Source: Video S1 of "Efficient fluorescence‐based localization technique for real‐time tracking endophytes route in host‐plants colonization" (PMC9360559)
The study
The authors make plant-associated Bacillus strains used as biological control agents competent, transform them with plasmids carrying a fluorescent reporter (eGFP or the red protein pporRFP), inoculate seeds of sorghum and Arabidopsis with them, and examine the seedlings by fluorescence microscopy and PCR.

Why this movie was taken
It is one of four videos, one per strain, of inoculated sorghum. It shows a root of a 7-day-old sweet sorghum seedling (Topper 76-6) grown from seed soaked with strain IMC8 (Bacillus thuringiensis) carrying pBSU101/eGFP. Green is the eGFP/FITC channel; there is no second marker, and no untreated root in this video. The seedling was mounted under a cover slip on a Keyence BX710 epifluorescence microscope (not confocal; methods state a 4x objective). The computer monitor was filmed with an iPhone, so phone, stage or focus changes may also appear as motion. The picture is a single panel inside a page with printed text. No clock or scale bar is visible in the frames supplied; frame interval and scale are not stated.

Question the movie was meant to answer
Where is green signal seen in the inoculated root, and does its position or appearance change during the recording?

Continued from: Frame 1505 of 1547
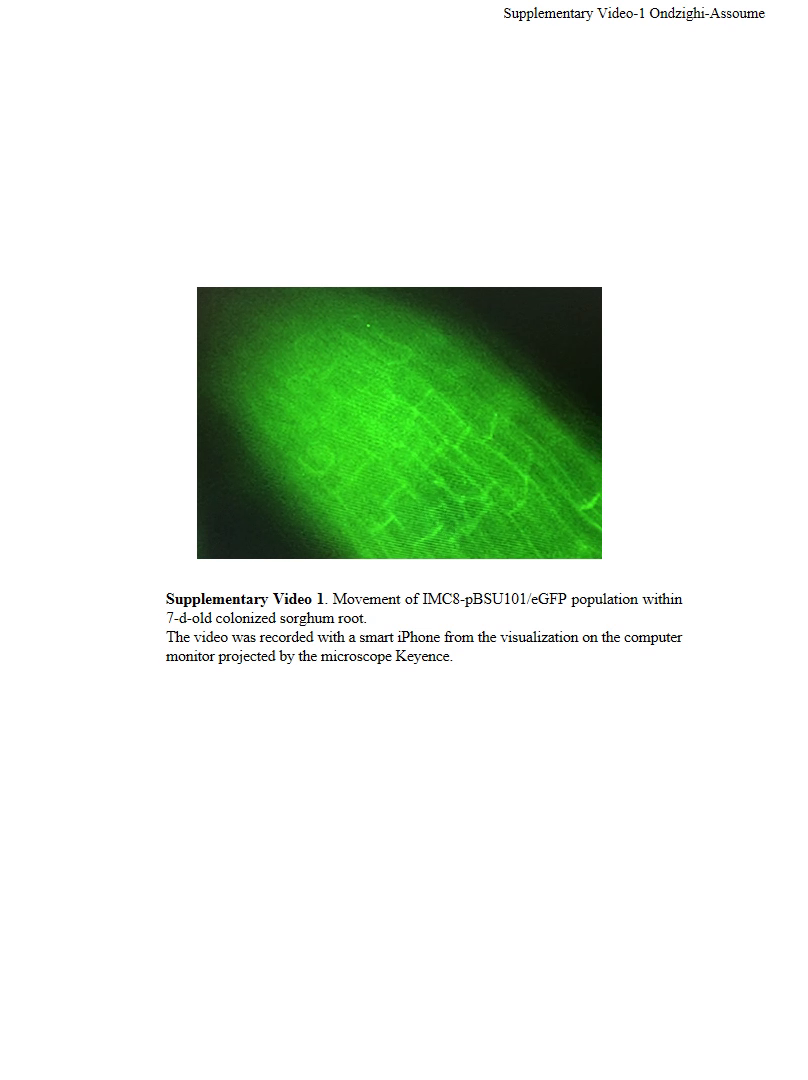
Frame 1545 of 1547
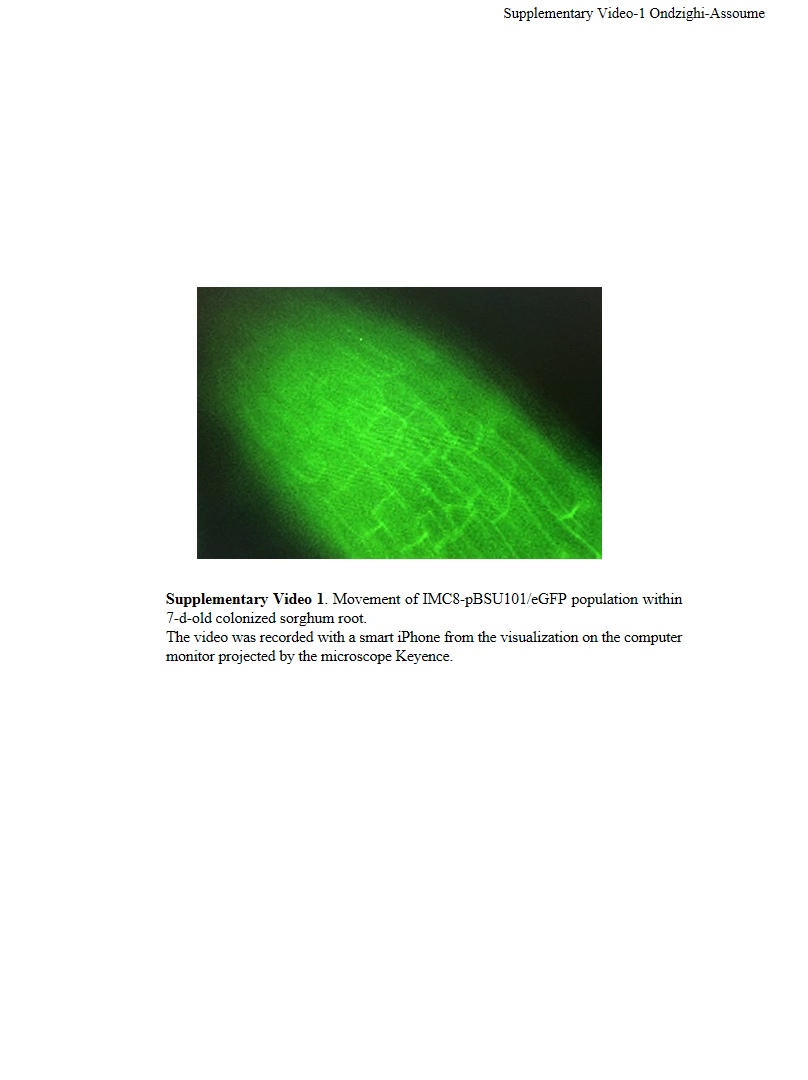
The root's cells and fluorescent structures stay in the same arrangement to the end, with no visible bacterial travel. Over probably just over a second, the stepped cross-wall, bent segments, flank junction and flank spot draw slightly closer together, by about 3 percent, which fits the phone backing away rather than tissue shrinking.

Polygonal cell outlines and a small spot among the mid-root cells become crisper, which points to another slight focal change, although screen ripple also alters contrast here. The closed ring behind the tip persists in place with its contrast unchanged, so it is a stable structure rather than a passing one.

Across the movie, signal fills the apical tissue and follows walls and cell junctions, with compact spots and bent segments between them. Its appearance changes with focus, exposure and view, but no resolved structure moves against its neighbours. The caption's "movement" of the population is therefore not demonstrated. Settled bacteria remain possible, especially at the compact spots, but wall autofluorescence could explain much of the pattern; an untreated root and resolved, time-stamped bacteria would be needed to decide.

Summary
A sorghum root grows as files of cells whose shared walls and corners form the apoplast, where endophytic Bacillus settle in other plants. Seeds were soaked in IMC8 carrying eGFP, so retained reporter could mark colonised sites, but phenolic-rich walls can fluoresce in the same channel [PMC7288016].

At frame 1, diffuse signal fills the probable apical tissue, and sharper signal follows side walls and cross-walls, with specks and bent segments between them. Through frame 537 these structures keep their places on the cell files as the view slides into older tissue and back. Between frames 537 and 1141, other cell outlines and a compact speck sharpen while the first structures soften, as focal changes would produce. The early layer returns after frame 1192, and near frame 1300 focus switches to a neighbouring plane of box-like cells. The early stepped cross-wall and bent segments are back in view by frame 1333 and remain at frame 1545. Glow changes were too fast and widespread for eGFP turnover, so exposure or viewing angle probably explains them. At an assumed 30 frames per second the movie lasts about 52 seconds.

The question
Partly. The movie shows where eGFP-channel signal lies: throughout the apical tissue, along walls and cell junctions, and in compact spots between walls (frames 1, 353, 1317, 1545). It does not show which of that signal is bacterial, because no rods are resolved and there is no untreated root. The companion movies of three other inoculated strains also show continuous wall outlines and bright cross-walls; they too are inoculated roots, so they cannot serve as that control.

Its appearance changes clearly, as different structures sharpen at frames 733, 945, 1317 and 1485, but refocusing explains this best. No resolved structure moves against its neighbours, even across frames 353 to 521, when swimming might have carried a rod about a cell length. With the root held fixed, no steadily moving spot appears in four stretches checked; one about 40 percent as contrasted as the round mid-root spot would have been found, one half that strength would mostly have been missed. Population movement is therefore not demonstrated; faint single swimmers are not excluded.

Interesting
1. The apical interior glow leaves and returns with its tissue (frames 381 to 521, 1357 to 1485). Young, cytoplasm-rich or thicker tissue could cause it, or bacteria drawn by exudates. In one study of GFP-labelled Paenibacillus, cells were absent from wheat root tips one day after inoculation but dense in the maize meristematic zone after three [PMC5226731], so other work does not settle it. I am fairly sure of its location, unsure of its source. Fixed-exposure confocal sections and emission spectra, compared with roots given plasmid-free IMC8 or none, would test this.

2. A compact speck blurs and resharpens at the same place beside a short bar (frames 945 to 1317). It could be a settled cluster, nucleus or autofluorescent particle. A round mid-root spot first stands alone between walls (frames 357, 1333) but lies at the end of a bent wall after a slight refocus (frame 1485), so it may be a wall corner. Fixed position is fairly secure; identity is open. High-magnification confocal imaging with wall and DNA stains, plus anti-GFP labelling, would distinguish them.

3. A few cross-walls outshine their neighbours (frames 381, 1357). This could mean local phenolics, bacteria lodged at cell ends, or walls standing edge-on. The unevenness is clear, its cause a guess. Three-dimensional wall imaging with spectral separation, in treated and untreated roots, would test it.

